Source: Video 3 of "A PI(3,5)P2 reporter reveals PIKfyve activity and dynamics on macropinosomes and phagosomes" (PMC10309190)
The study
The authors develop fluorescent probes for the signalling lipid PI(3,5)P2, which is made by the kinase PIKfyve, and use them in living Dictyostelium amoebae and mammalian cells to study the compartments formed when cells engulf particles or fluid.

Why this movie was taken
It compares two versions of the probe in the same cell. A wild-type (label WT) Dictyostelium cell co-expresses SnxA-GFP (green), the full-length SnxA protein, and 2xPX-RFP (magenta), a tandem repeat of only its lipid-binding PX domain. Both are meant to report PI(3,5)P2. The cells are given yeast labelled with Alexa405 (blue) to engulf. Three panels show the same field: left, 2xPX-RFP with yeast; middle, SnxA-GFP with yeast; right, merge of all channels. Spinning-disc microscopy according to the caption, one image every 20 s; the printed clock runs from -20 s to 660 s (the caption does not define time zero). Scale bar 2 µm.

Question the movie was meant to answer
Where is each probe in the cell before, during and after uptake of a yeast, how does its signal change over time, and do the two probes behave alike or differently?

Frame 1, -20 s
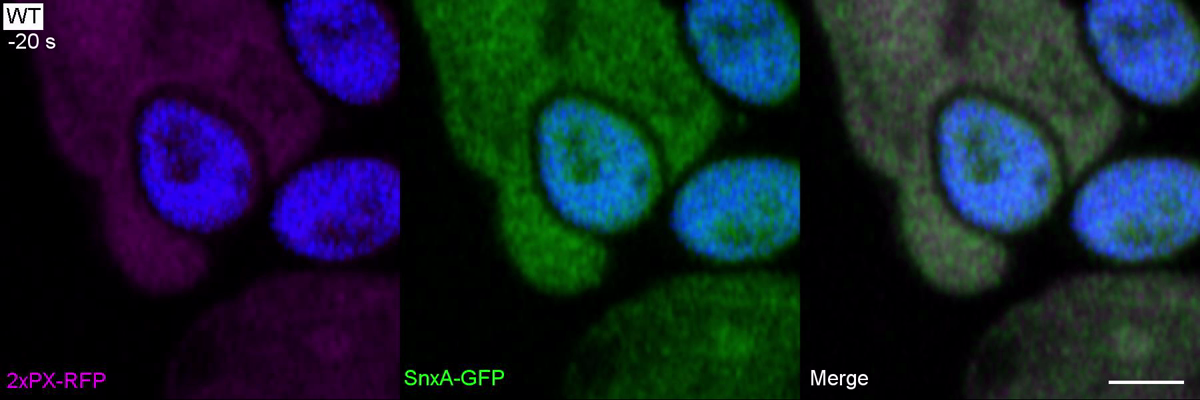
A Dictyostelium amoeba is engulfing a yeast. In such cells, actin-driven protrusions climb around the particle until the rims meet and fuse, sealing off a phagosome. The phagosome then matures into an acidic, digestive compartment. From other work, new phagosomes gain PI3P soon after sealing, and PIKfyve converts it to PI(3,5)P2, which supports later fusion and digestion. SnxA-GFP and 2xPX-RFP should both move from cytosol to membrane when PI(3,5)P2 appears. Comparing them in one cell tests whether the PX domain alone is enough for recruitment at the same place and time as the full-length protein.

At this moment the cell is still in the cup stage: two lobes of cytoplasm flank the labelled yeast, which remains open to the medium on the side between their tips. Both probes are spread through the cytosol, including the lobes, and neither is clearly enriched on the cup membrane or the outer plasma membrane. This suggests little accessible PI(3,5)P2 there before closure. The yeast's signal in the SnxA-GFP panel probably reflects bleed-through or autofluorescence, since free yeasts show it too. A neighbouring cell has a faint internal patch in both channels, possibly an endocytic compartment already carrying probe.

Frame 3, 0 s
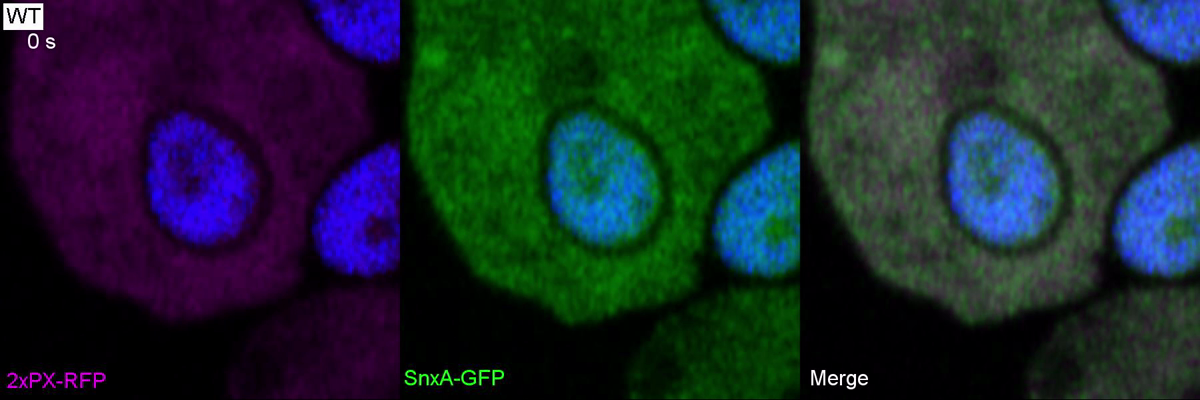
The amoeba has closed its cup within these 20 s: cytoplasm now surrounds the yeast on all sides in this plane, where the lobe tips had left it open to the medium. The lobes have merged into a broad, smooth cell outline, as expected when the protrusions meet and the actin that drove them is taken apart. Sealing fits the printed clock zero, though a remaining opening above or below this plane cannot be excluded.

Both SnxA-GFP and 2xPX-RFP remain cytosolic right up to the new phagosome, with no bright ring on its membrane. The dark rim is probably unlabelled yeast wall and the narrow space around it. Closure alone therefore does not recruit either probe, consistent with PI(3,5)P2 needing time to be made, since PIKfyve first needs PI3P. A small SnxA-GFP patch near the cell edge, less obvious with 2xPX-RFP, may be an existing endocytic compartment. A separate probe-poor area could be a vacuole.

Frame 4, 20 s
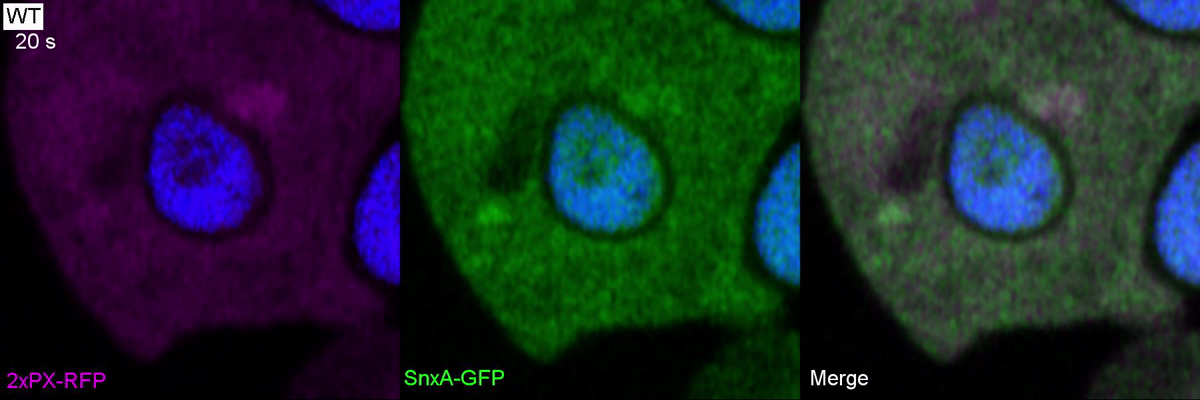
The newly enclosed phagosome still carries no detectable PI(3,5)P2 signal 20 s after apparent sealing. SnxA-GFP and 2xPX-RFP both remain cytosolic right up to the dark yeast rim, and neither forms a ring. This fits a lag while PI3P builds up and PIKfyve acts on it. Meanwhile the amoeba keeps changing shape, its cytoplasm now spreading farther around the phagosome.

The probes do differ at smaller structures. A diffuse 2xPX-RFP patch has appeared beside the phagosome, with only a weak SnxA-GFP counterpart, while a compact SnxA-GFP spot on the other side has little 2xPX-RFP. These may be endocytic vesicles or clusters moving into the focal plane, or probe-specific accumulations. Because the two signals do not match, neither patch alone is good evidence for PI(3,5)P2, and nothing shows that either is fusing with the phagosome. The elongated probe-free area nearby is probably a fluid-filled vacuole, possibly the contractile vacuole.

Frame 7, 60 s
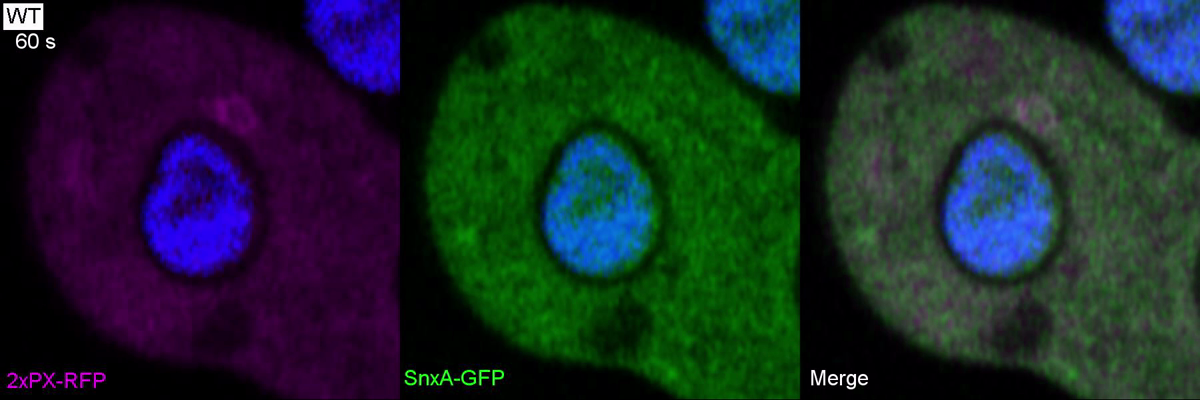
The phagosome is still in its lag phase 60 s after apparent sealing. SnxA-GFP and 2xPX-RFP stay cytosolic up to the dark yeast rim, so PI(3,5)P2 has not yet built up to a detectable level on this membrane. PIKfyve may not have arrived, or may not have made enough lipid.

The amoeba does seem to contain another compartment that already carries probe. Near the phagosome, 2xPX-RFP now outlines a small hollow ring, as expected for a membrane-bound vesicle. At 40 s a vesicle in this region also had a SnxA-GFP spot, which supports PI(3,5)P2 there more than the earlier note allowed, but SnxA-GFP is barely above cytosol at 60 s. It is probably an older endosome or macropinosome, possibly the earlier diffuse patch. It lies close to the phagosome, but no fusion is visible.

The cell has also rounded up, and the probe-free vacuole has changed shape and position, consistent with a mobile fluid-filled compartment.

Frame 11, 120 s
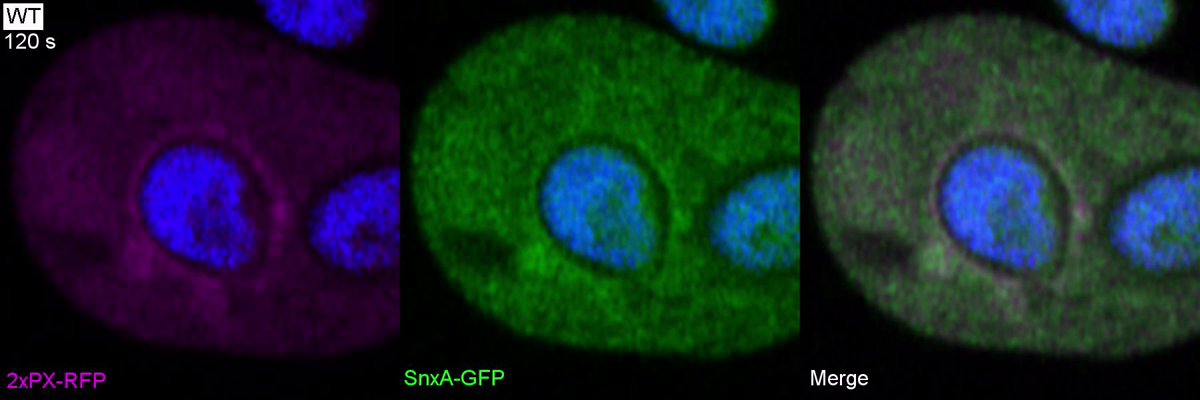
The phagosome is leaving its lag phase: by 120 s its membrane has begun to gather 2xPX-RFP, seen as a thin, uneven rim just outside the dark yeast wall. The rim was absent at 80 s and only hinted at along one side at 100 s, so PI(3,5)P2 probably reaches a detectable level about 100-120 s after apparent sealing, once PIKfyve has PI3P to work on. SnxA-GFP shows at most a trace of this rim above its brighter cytosolic pool, so a later arrival cannot yet be told from lower contrast.

Both probes share a patch beside the phagosome, and 2xPX-RFP has a brighter spot on its opposite side. These may be probe-bearing vesicles clustering or docking there, or locally lipid-rich membrane; fusion is not resolved. The small ring seen at 60 s can no longer be followed.

A second yeast, now bordered by cytoplasm where visible, has no clear probe rim. Whether it is fully enclosed is uncertain. The first yeast has turned within its phagosome as the cell moves.

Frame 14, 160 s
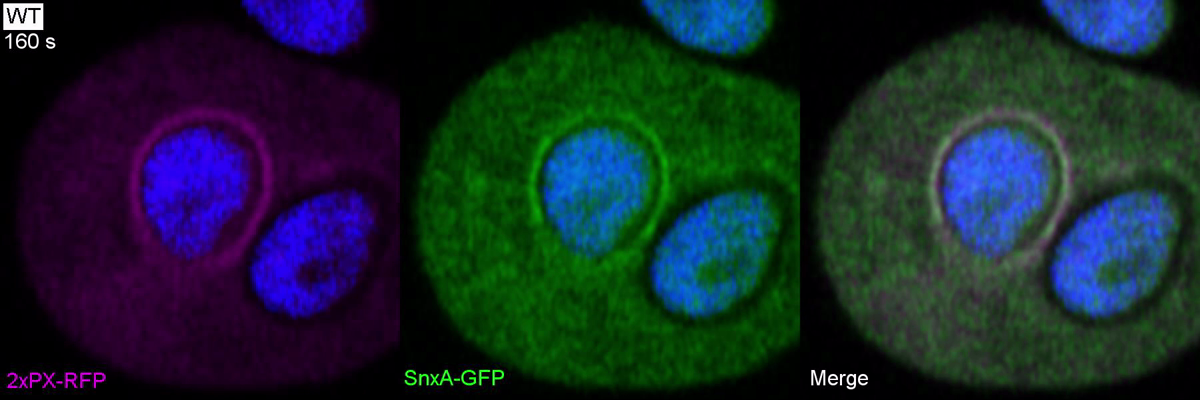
The phagosome has now built up enough PI(3,5)P2 to recruit both probes. By 140 s, 2xPX-RFP traces almost the whole membrane while SnxA-GFP is fainter and patchier. By 160 s both form a clear, largely overlapping ring, weakest on the lower side, perhaps because the membrane there is tilted or lags behind. Recruitment thus goes from a trace to obvious in about 40 s, as expected if PIKfyve is converting PI3P around most of the membrane. The PX domain alone is enough to reach this membrane at nearly the same time as full-length SnxA. The slight 2xPX-RFP lead may reflect tandem binding sites or SnxA-GFP's brighter cytosolic background.

The second yeast is now surrounded by cytoplasm in this plane but has no ring, so recruitment is specific to the older phagosome, and the newer one is probably still in its lag.

The patches beside the phagosome have faded, but fusion was not seen. The probe-free vacuole has disappeared, having either emptied, as a contractile vacuole does, or left the plane.

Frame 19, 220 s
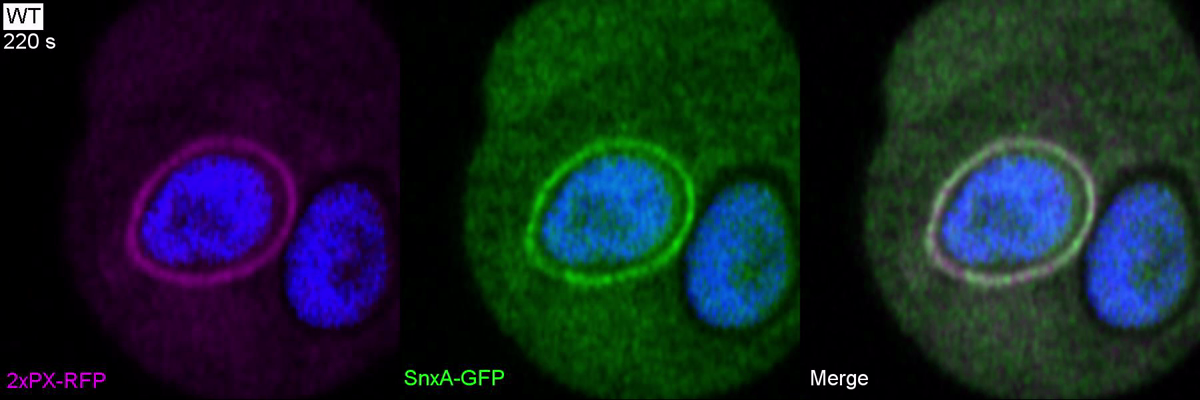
The phagosome has finished converting to a PI(3,5)P2-rich compartment, as far as the probes can show. By 180 s 2xPX-RFP encircles it while SnxA-GFP remains weak on the lower side. By 200 s both form a complete, bright ring, and little changes by 220 s, suggesting that lipid synthesis and turnover are approaching balance or that probe binding is levelling off. The earlier gap was therefore temporary; because the phagosome also turned, a local delay and membrane tilt remain hard to separate. The matching rings strengthen the case that the PX domain alone reports the same membrane as full-length SnxA.

At 180 s a small spot carrying both probes sits on the ring, possibly a docked vesicle, but it is gone by 200 s without visible fusion. Another shared patch near the second yeast fades by 220 s.

That second phagosome still lacks a ring at least 60 s after appearing enclosed, consistent with the first one's lag. PI(3,5)P2 thus seems controlled by each phagosome's own age, not switched on cell-wide.

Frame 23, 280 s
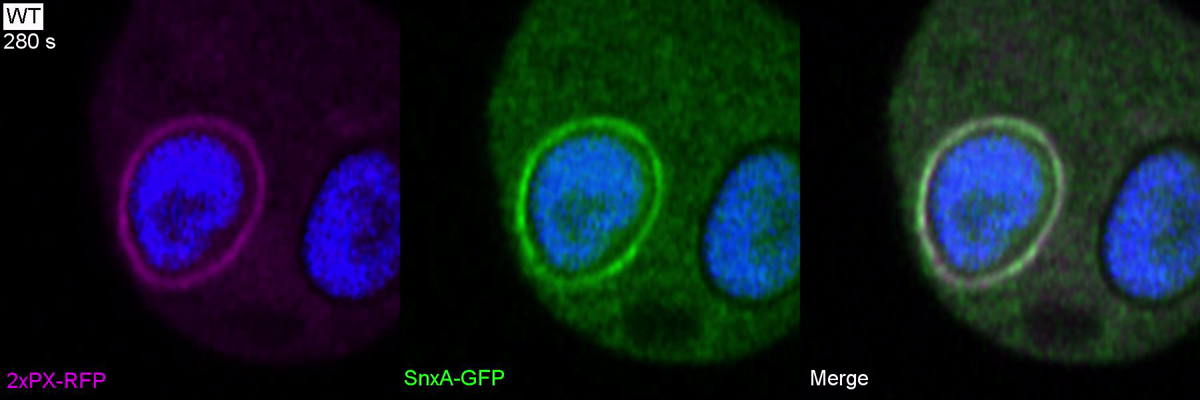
The phagosome is holding its PI(3,5)P2-rich state: SnxA-GFP and 2xPX-RFP both keep a continuous, overlapping ring through 280 s, even as the yeast and its compartment turn within the cell. A steady ring probably reflects ongoing PIKfyve synthesis balanced by lipid turnover, though saturated probe binding could look the same. Neither probe leaves ahead of the other, so the PX domain so far matches full-length SnxA in retention as well as arrival.

The second yeast, now farther from the first, still has no ring in the part visible. It has appeared enclosed for at least 120 s, around when the first phagosome gained only a trace. It may be near the end of its lag, or may have sealed later than it appeared to in this plane.

A probe-free vacuole reappears near the cell edge by 240 s and widens by 280 s. This fits a contractile vacuole refilling, although drift into focus could contribute.

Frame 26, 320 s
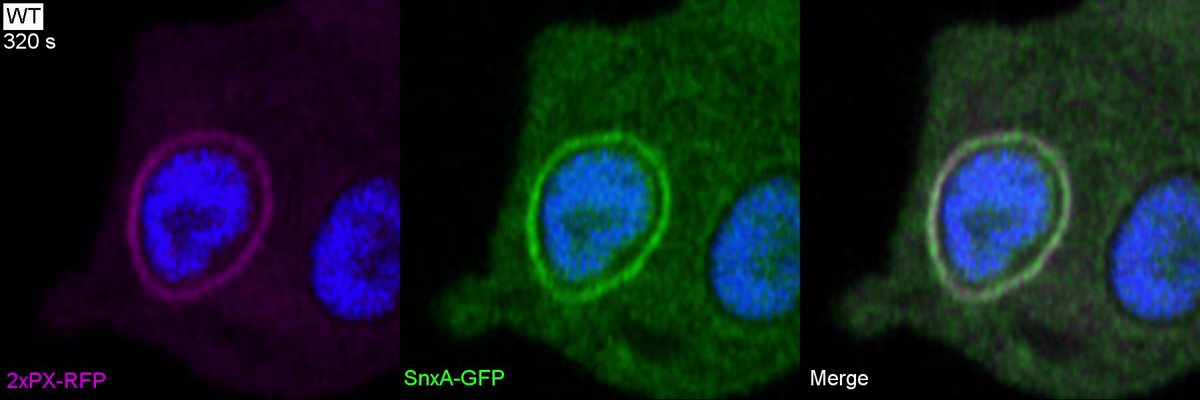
The phagosome keeps its PI(3,5)P2-rich membrane while the amoeba around it remodels. SnxA-GFP and 2xPX-RFP still form complete, overlapping rings at 320 s, at least 120 s after the full ring formed, so neither probe is released early.

The cell pushes out a broad, rounded lobe beside the phagosome by 300 s, then draws it back to a small knob by 320 s while its opposite side flattens. This is probably a short-lived pseudopod or pressure-driven bleb; without an actin marker they cannot be told apart. Both probes fill it as cytosol without marking its surface, so the lipid signal stays on the phagosome. The probe-free vacuole shrinks to a thin slit, probably by emptying or being squeezed, or by leaving focus.

The second phagosome may be starting to gain PI(3,5)P2. At 300 s its border is barely above cytosol, but by 320 s SnxA-GFP traces a thin, broken rim on its visible side, about a fifth brighter than the cytosol, with a fainter hint in 2xPX-RFP. This is about 160 s after the yeast appeared enclosed, whereas the first phagosome's trace came at 100-120 s. Its lag is therefore longer, or it sealed later than this plane suggests, which weakens my earlier idea of a fixed age-based timer.

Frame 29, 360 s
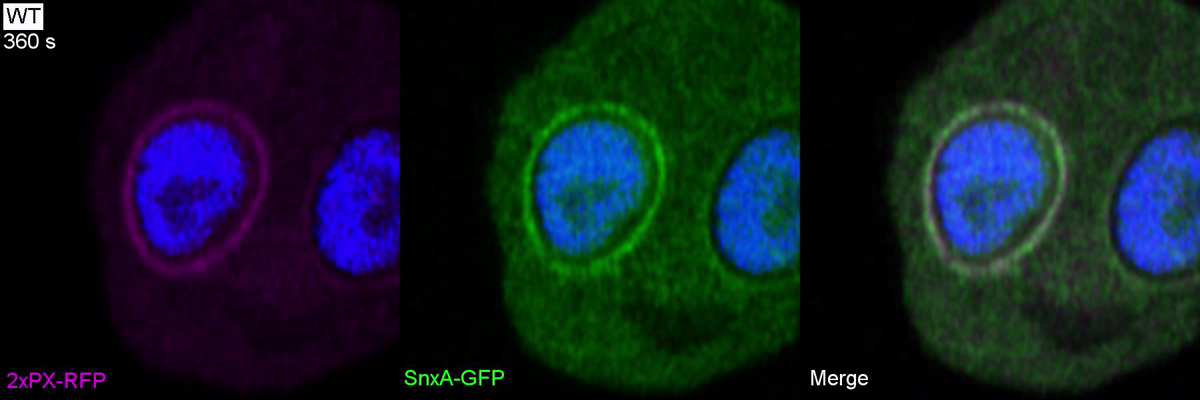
The second phagosome is now making a small amount of PI(3,5)P2. The rim suspected at 320 s persists at 340 and 360 s: SnxA-GFP and 2xPX-RFP both mark a thin line just outside the dark yeast border on most of its visible side, about 20-30% above the surrounding cytosol. 2xPX-RFP does not lead here, and SnxA-GFP was if anything the first to be seen. The slight 2xPX-RFP lead on the first phagosome therefore probably reflects its lower cytosolic background rather than earlier binding. This membrane is far less marked than the first one was at a similar stage of ring formation, so PIKfyve activity or its substrate PI3P may be lower here.

The first phagosome keeps complete rings of both probes. They look slightly fainter by 360 s, which could be early lipid loss, bleaching or a focus change, but neither probe is clearly leaving first.

The amoeba has withdrawn its knob and by 340 s pushes out a rounded lobe elsewhere, which merges into a smooth outline by 360 s, probably as cytoplasm flows in behind it. The probe-free vacuole widens again, consistent with contractile vacuole refilling.

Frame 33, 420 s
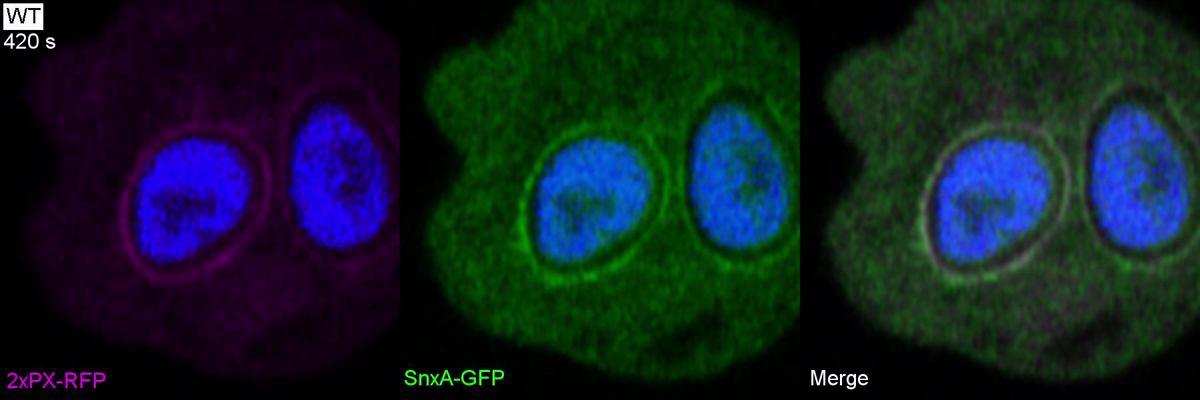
The second phagosome holds a low level of PI(3,5)P2 without building up as the first did. Both probes keep a thin rim in each image, stronger for 2xPX-RFP at 380 s and about equal by 420 s, when both stand some 25% above the cytosol. The first phagosome went from a trace to more than twice the cytosol in 80 s, so here PIKfyve activity or PI3P is probably lower. Bleaching alone would not explain the difference, because the cytosol it is compared with has bleached too.

The first phagosome keeps both rings through 400 s, but they are fainter and less even at 420 s, with SnxA-GFP dropping most, from about 1.9 to 1.5 times the cytosol. This may be the start of lipid turnover; a focus change or probe shared with the second membrane are alternatives.

A diffuse area beside the first phagosome is richer in 2xPX-RFP than in SnxA-GFP. It may be the nucleus, where 2xPX accumulates in mammalian cells [PMC12667876], so this difference need not involve the lipid.

The amoeba extends a lobe from a small tip at 380 s to a large protrusion at 400 s; by 420 s a notch separates two broad lobes. Neither probe marks their surface. The probe-free vacuole narrows, probably by emptying or leaving focus.

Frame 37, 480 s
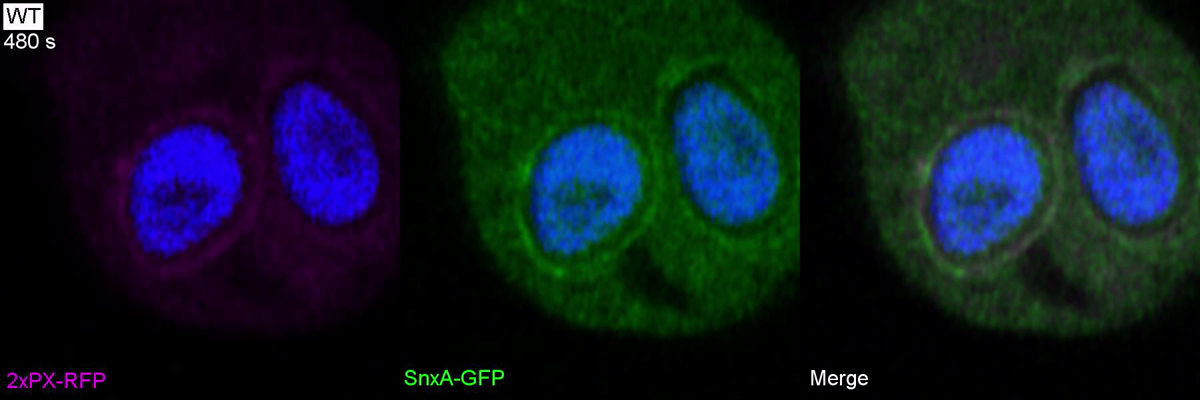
The first phagosome holds a reduced amount of PI(3,5)P2. Both probe rings persist but dim through 480 s, with SnxA-GFP becoming patchier. The cytosol dims as well, 2xPX-RFP to less than half its starting level, so bleaching explains much of the fading. Measured against the cytosol, however, the rings are also weaker than at their peak: about 1.5 instead of 2.1 times for SnxA-GFP, and 1.6-2.0 instead of 2.6 for 2xPX-RFP. Bleaching of two freely exchanging pools should leave that ratio unchanged, so some probe has probably left the membrane, although focus could contribute. The ratio changes little within this interval.

The second phagosome stays at its low level: both probes leave only faint, partial rims, roughly 5-25% above the cytosol.

Small patches come and go beside the first phagosome: one between the two phagosomes at 440 s, stronger with SnxA-GFP, then one with both probes on the far side at 460 s, leaving a small spot there at 480 s. These may be vesicles docking; fusion is not seen.

The amoeba absorbs its two lobes by 440 s and briefly extends a blunt tip at 460 s, while its probe-free vacuole widens, consistent with refilling.

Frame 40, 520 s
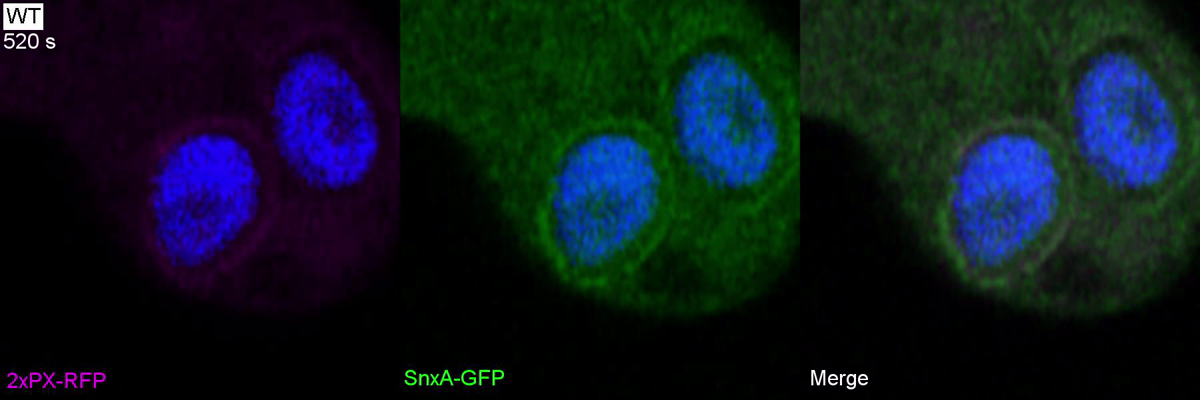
The first phagosome still holds PI(3,5)P2 at 520 s, so any loss of the lipid is gradual rather than an abrupt switch-off. Both probes trace a dim but nearly complete ring, about 1.7 times the cytosol for 2xPX-RFP and 1.5 times for SnxA-GFP, and they still share the same membrane.

Probe-bearing patches continue to visit both phagosomes. At 500 s a spot, clearest with 2xPX-RFP, sits on the first ring, elsewhere on it than the spot of 480 s, and a patch with both probes lies against the second phagosome. Neither stands out by 520 s; they may be vesicles that fused, detached or left the plane.

The second phagosome keeps its low signal, only 10-15% above the cytosol with either probe at 520 s, so there is no evidence that the PX domain releases earlier. Both yeast profiles are also slightly smaller in this image, so the plane has probably shifted and weakened the rims.

The amoeba is sending a broad stream of cytoplasm away from the phagosomes, which leaves a concave margin beside the first one and presses that compartment close to the cell edge. This is probably a large pseudopod or a shift in cell polarity. The probe-free vacuole becomes rounder and less distinct, through partial emptying or a focus change.

